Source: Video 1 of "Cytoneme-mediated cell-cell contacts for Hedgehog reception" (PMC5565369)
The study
The authors examine cytonemes (signalling filopodia) of Hh-receiving anterior (A) compartment cells and Hh-producing posterior (P) compartment cells, in wing discs and in living pupal abdominal histoblasts.

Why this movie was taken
To film the filopodia of A compartment histoblasts with and without overexpression of the Hh co-receptor Ihog. Pupae are about 30 h after puparium formation; ptc.Gal4 with tub.Gal80ts drives expression in Hh-receiving cells for 24 h. Panel A: control, GMA-GFP alone (actin-binding domain of moesin fused to GFP; labels actin). Panels B, B', B'': GMA-GFP plus Ihog-RFP, showing GMA, Ihog and their merge (GMA green, Ihog magenta). A, B and B' use inverted grey, so signal is dark. Anterior is left. The whole tissue moves towards the dorsal midline (outside the field), up in A and down in B. Confocal stacks were taken every 2 min; the printed clock runs from 0 to 28 min. Scale bars 10 µm.

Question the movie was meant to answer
How do filopodia of Hh-receiving cells behave over time, and does behaviour differ with Ihog overexpression or with the Ihog level in a filopodium?

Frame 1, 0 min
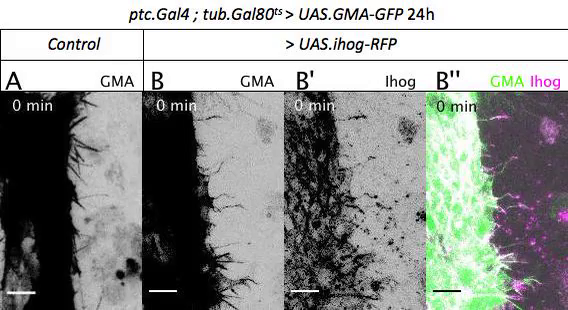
The Hh-receiving histoblasts of the anterior compartment are reaching posteriorly, across the compartment border, with actin-based filopodia. These epithelial cells build the adult abdomen. Posterior cells make Hh, and anterior cells near the border detect it through Patched together with co-receptors such as Ihog. Because Hh is lipid-modified and membrane-bound, cytonemes are thought to bring receptor and ligand membranes into contact. The ptc driver labels only the receiving cells, so their protrusions stand out over the unlabelled, presumably Hh-producing territory; any filopodia lying within the saturated GMA band are hidden.

At 0 min, control cells already bear many filopodia, mostly straight, spike-like and a few micrometres long, with the longest near 10 µm. Filopodia therefore form without added Ihog. Ihog-overexpressing cells send out protrusions of broadly similar reach, several of them slender and curved. Ihog-RFP lies along many of these, but unevenly, so individual filopodia differ in Ihog level. Ihog puncta also lie beyond the labelled cells; these could be vesicles or membrane fragments released by them, or parts of filopodia too faint to trace with GMA.

In other work, Ihog stabilises cytonemes. One frame cannot show lifetime, so the test is whether Ihog-rich filopodia persist while control ones extend and retract.

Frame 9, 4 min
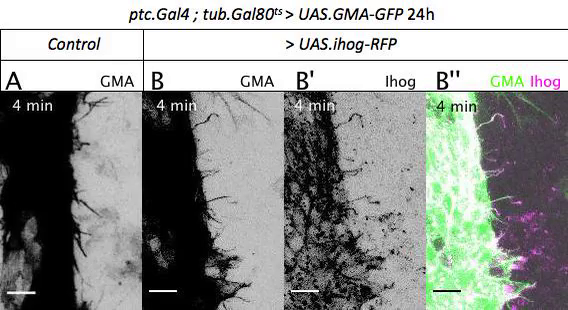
Control receiving cells are replacing filopodia within minutes. Most of the spikes crowded together at 0 min are lost or rearranged by 2 min, when a few longer, thinner ones appear. By 4 min one stretch of border is almost bare, while cells farther from the midline still bear spikes. This fits actin that polymerises at tips and then disassembles or is pulled back, though tissue drift makes individual spikes hard to track.

With extra Ihog, the filopodium nearest the upper end of the labelled border persists through all three time points. It carries Ihog throughout, and its shaft bends into a hook while its base drifts with the tissue. Probably its distal part is held or dragged as the cell moves; bending alone does not prove adhesion. Neighbouring filopodia also change length and shape, so Ihog does not freeze them all. This hints at stabilisation, but 4 min is too short to establish it.

Long GMA-positive processes with little visible Ihog appear beyond the border; their origin is unclear.

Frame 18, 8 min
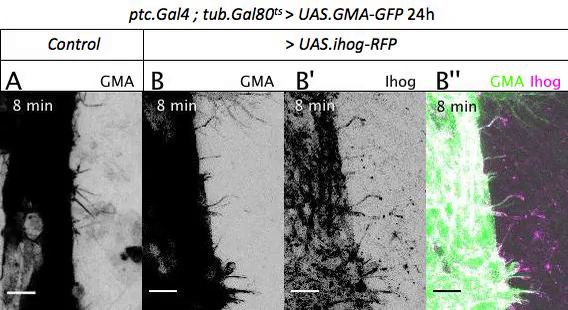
Control receiving cells keep turning over their filopodia. The spikes on the stretch nearest the ventral side are gone or reduced to stubs by 6 min, and those toward the midline shorten or disappear by 8 min. One group of cells between them still carries a fan of long, straight filopodia, so protrusive activity is local and shifts along the border.

In Ihog-overexpressing cells, the Ihog-rich filopodium near the upper end has now lasted at least 8 min. Its hook deepens and then partly opens, so stabilised does not mean rigid. A second Ihog-bearing filopodium, midway along the border, also appears to persist as it curves, while a thin one extends by 6 min and remains at 8 min. The broad, web-like protrusions farther down reorganise into a rounded lobe and separate spikes, so Ihog-expressing cells still remodel actin.

Near the curved filopodium, a row of Ihog puncta continues beyond the detectable GMA. This favours membrane too thin or actin-poor to trace, although released fragments remain possible.

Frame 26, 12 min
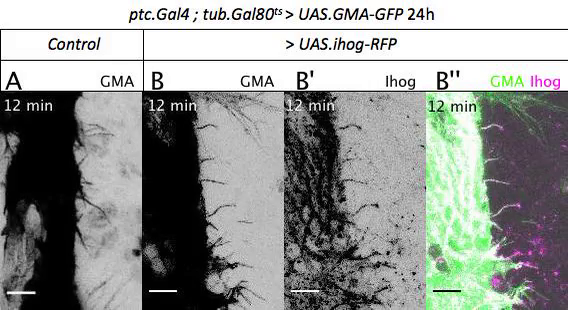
Control receiving cells keep renewing their filopodia, and the active sites shift along the border. Toward the midline, where the edge was nearly bare at 8 min, cells put out straight spikes by 10 min and a fan of slender filopodia by 12 min. Ventral to the earlier fan, a steeply angled pair about 10 µm long arises from stubs between 8 and 10 min; at 12 min one of them remains, still about 11 µm long. The fan itself thins to one conspicuous long filopodium, so some control protrusions may also last several minutes.

With extra Ihog, the upper filopodium has now lasted 12 min, its hook relaxing into a shallow arch, and the curved one midway along the border persists too, at about 12 µm. Between them, one filopodium shortens while another lengthens from a stub, both carrying Ihog. Persistence therefore still allows length changes. Nearer the midline, cells spread a broad web by 10 min that resolves into many spikes, probably through local actin rearrangement; neighbouring spikes range from Ihog-rich to nearly Ihog-free.

Beyond the border at 10 min lie a row of Ihog puncta without GMA and, nearby, a GMA strand with little Ihog. Neither joins a traceable shaft; by 12 min the row is gone but the strand remains, so the puncta's link to any filopodium is unproven.

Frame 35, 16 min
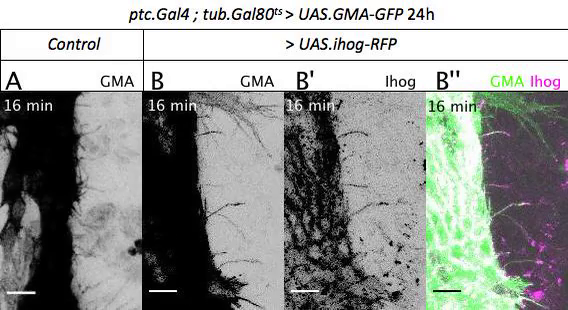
Control receiving cells have withdrawn or disassembled most of their long filopodia. At the base of the long one left from the earlier fan only a faint filopodium of about 8 µm is traceable at 14 min, and it is gone by 16 min; the slender group toward the midline also shortens. By 16 min many short, fine spikes line the border, so the cells keep initiating protrusions but few are long.

With extra Ihog, the upper filopodium has now lasted 16 min. The curved one midway along the border also persists: it lengthens from about 12 to about 17 µm between 12 and 14 min, then stays about 15 µm or longer as it kinks. Ihog-rich filopodia can therefore be long-lived and still elongate. The straighter one between them becomes faint for GMA but keeps clear Ihog along its shaft, suggesting its membrane outlasts much of its actin; loss of focus alone should have dimmed both.

Beside the kinked filopodium, a thin process that was a short GMA segment at 14 min reaches about 15 µm by 16 min, with faint Ihog along its distal part and an Ihog punctum at its end. Following its lifetime will test whether Ihog level predicts stability. Nearer the midline, the Ihog-expressing cells' spiky web remodels into a compact lobe.

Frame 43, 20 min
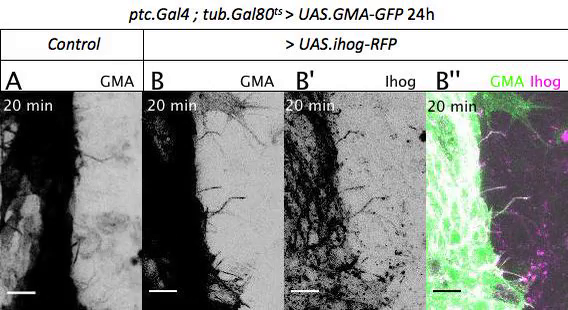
Control receiving cells are again concentrating long-range protrusion at a few sites. The fine spikes present at 16 min have thinned out by 20 min, leaving one stretch of border nearly smooth. A filopodium of about 11 µm at 18 min is gone by 20 min, when a different one, roughly 9 µm nearer the midline, reaches about 12 µm at a site that bore only a shorter, fainter process. The tissue shifts only about 1 µm in that interval, so the two are distinct, and both loss and growth fit within 2 min.

With extra Ihog, the upper filopodium has now lasted 20 min, and the kinked one keeps its length while bending more sharply. The straight filopodium between them regains GMA by 18 min while its Ihog hardly changes, so reassembly of its actin is likelier than a return to focus.

The thin process beside the kinked one does carry Ihog, at roughly half the kinked one's contrast. Its GMA is barely above background at 18 and 20 min, yet its Ihog arc stays traceable. Its membrane has thus apparently persisted, so it gives no sign yet of weaker stabilisation at low Ihog.

The low-Ihog processes at the upper end belong to a separate GMA-positive cell, possibly a haemocyte, whose body is now visible.

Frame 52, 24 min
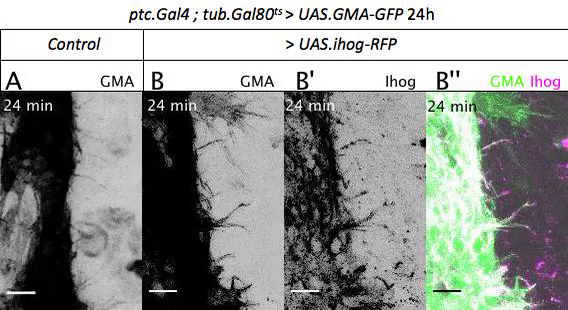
Control receiving cells can put out long filopodia quickly. At the midline-side edge of the stretch that was nearly smooth at 20 and 22 min, they bear a slender filopodium of roughly 12 µm by 24 min. If it grew entirely within the imaged depth, its average extension was at least about 6 µm/min. Toward the midline, the conspicuous long filopodium stays at its site at 22 min, but by 24 min only fainter ones remain, one of them at that same site. Farther ventrally, a steep filopodium hugging the border at 20 and 22 min is reduced to stubs.

With extra Ihog, the upper filopodium has now lasted 24 min, straightening and lengthening slightly. The kinked one also persists and straightens, so its bend was not fixed. The filopodium between them again loses about half of its GMA signal while its Ihog is undiminished, repeating the separation of actin and Ihog.

The thin, lower-Ihog process is traceable for GMA again at 22 min and clearly at 24 min, and its Ihog can be followed at both times. It has therefore lasted at least 8 min with about half the kinked filopodium's Ihog, so modest Ihog does not make it short-lived. Toward the midline, the Ihog-expressing cells' web sharpens into a star of spikes.

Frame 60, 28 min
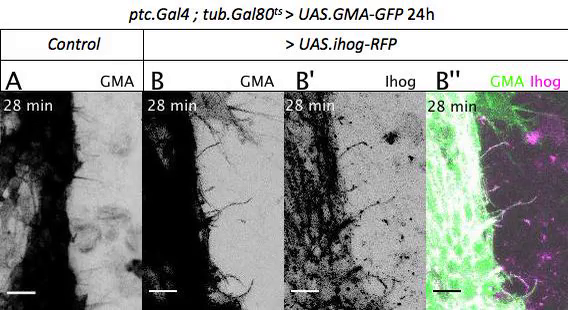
Two Ihog-rich filopodia last through the end of the movie, while neighbouring protrusions are still lost or rebuilt. The upper filopodium spans all 28 min. The kinked one also persists, as a smooth arc of about 17 µm, so both outlast most control filopodia I could follow. The filopodium between them is nearly free of GMA at 26 min though rich in Ihog, then shortens to an Ihog-bearing stub, so Ihog does not guarantee constant length.

The thin, lower-Ihog process seems cut off from its base at 26 min, and by 28 min only a punctum positive for Ihog and GMA remains nearby. Its shaft may have broken or partly left focus. It lasted at least 10 min, close to the roughly 10 min typical of wild-type cytonemes (PMC9512826) and less than the two Ihog-rich ones. That fits weaker stabilisation at lower Ihog, but is a single case. Toward the midline, the Ihog-expressing cells' star collapses into a lobe, then puts out slender curved filopodia.

Control receiving cells keep the slender filopodium at its site from 24 to 28 min while it shortens from about 12 to 10 µm, with few other long ones. Overall, the movie fits Ihog prolonging filopodial lifetime without stopping actin remodelling, though few filopodia were tracked.

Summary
Anterior, Hh-receiving histoblasts extend actin-based filopodia over posterior, presumably Hh-producing territory. Such cytonemes are thought to bring receptor and co-receptor membranes close to membrane-bound Hh.

Control cells keep replacing theirs: the dense spikes at 0 min are mostly lost or rearranged by 2–4 min, a local fan stands out at 8 min, short fine spikes line the border at 16 min, and only a few long filopodia remain at 20 and 28 min. One of about 11 µm is lost between 18 and 20 min, and one of roughly 12 µm appears between 22 and 24 min, so both loss and extension can be fast.

With extra Ihog, the upper filopodium lasts all 28 min. The curved one midway along the border, followed from about 4 min, grows from roughly 9 to 12 µm by 8 min and to about 17 µm by 14 min, kinks at 16–20 min and remains a smooth arc of about 17 µm at 28 min. Toward the midline, Ihog-expressing cells still remodel webs, lobes and spikes, so Ihog does not halt actin dynamics.

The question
The movie answers it partly. Most control filopodia are lost or changed within minutes (0, 8, 16 and 20 min), although one site toward the midline bears a progressively fainter one from 20 to 28 min. With Ihog overexpression, some Ihog-rich filopodia persist far longer (the same two at 8, 16, 20 and 28 min) while bending and changing length. This supports stabilisation, as in other work on histoblasts, where extra Ihog stabilised roughly 75% of cytonemes (PMC8410076) against a typical wild-type lifetime of about 10 min (PMC9512826).

The dependence on Ihog level is only suggested: one thin process with about half the kinked filopodium's Ihog lasts at least 10 min (16–26 min) and is lost by 28 min, but could have left focus. Toward the midline, Ihog-rich spikes at 12 min are rearranged by 16 min, so Ihog level alone does not predict persistence. Few filopodia, one tissue per condition, 2 min sampling, drift and a saturated cell band limit the comparison. Lifetimes need measuring across many pupae.

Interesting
1. Actin and Ihog can separate. The filopodium between the two long-lived ones lost much of its GMA at 14–16 min, regained it by 18 min and faded again at 24–26 min, while its Ihog never dropped with it. The thin process likewise kept its Ihog when its GMA was barely detectable at 18–20 min. Membrane may outlast actin. Confidence is moderate: loss of focus should dim both signals, but the two need not be equally easy to detect. Faster, deeper stacks with a neutral membrane marker would test this.

2. Long-lived Ihog filopodia hook, kink and straighten, whereas most control spikes are straight. Ihog may promote adhesion to posterior cells or matrix, so that tissue movement bends the shafts; in other work, Ihog molecules on apposed membranes bind each other and stabilise cytonemes (PMC8131103). The bending is clear; its cause is a guess. Labelling posterior membranes and cutting filopodia by laser, to look for recoil, would test it.

3. Ihog puncta lie beyond traceable GMA throughout, at times in rows (6–10 min). They could be released vesicles, filopodial fragments or material taken up by haemocytes. I am sure they are present, not of their origin. Vesicle and haemocyte markers, or correlative electron microscopy, could distinguish these.

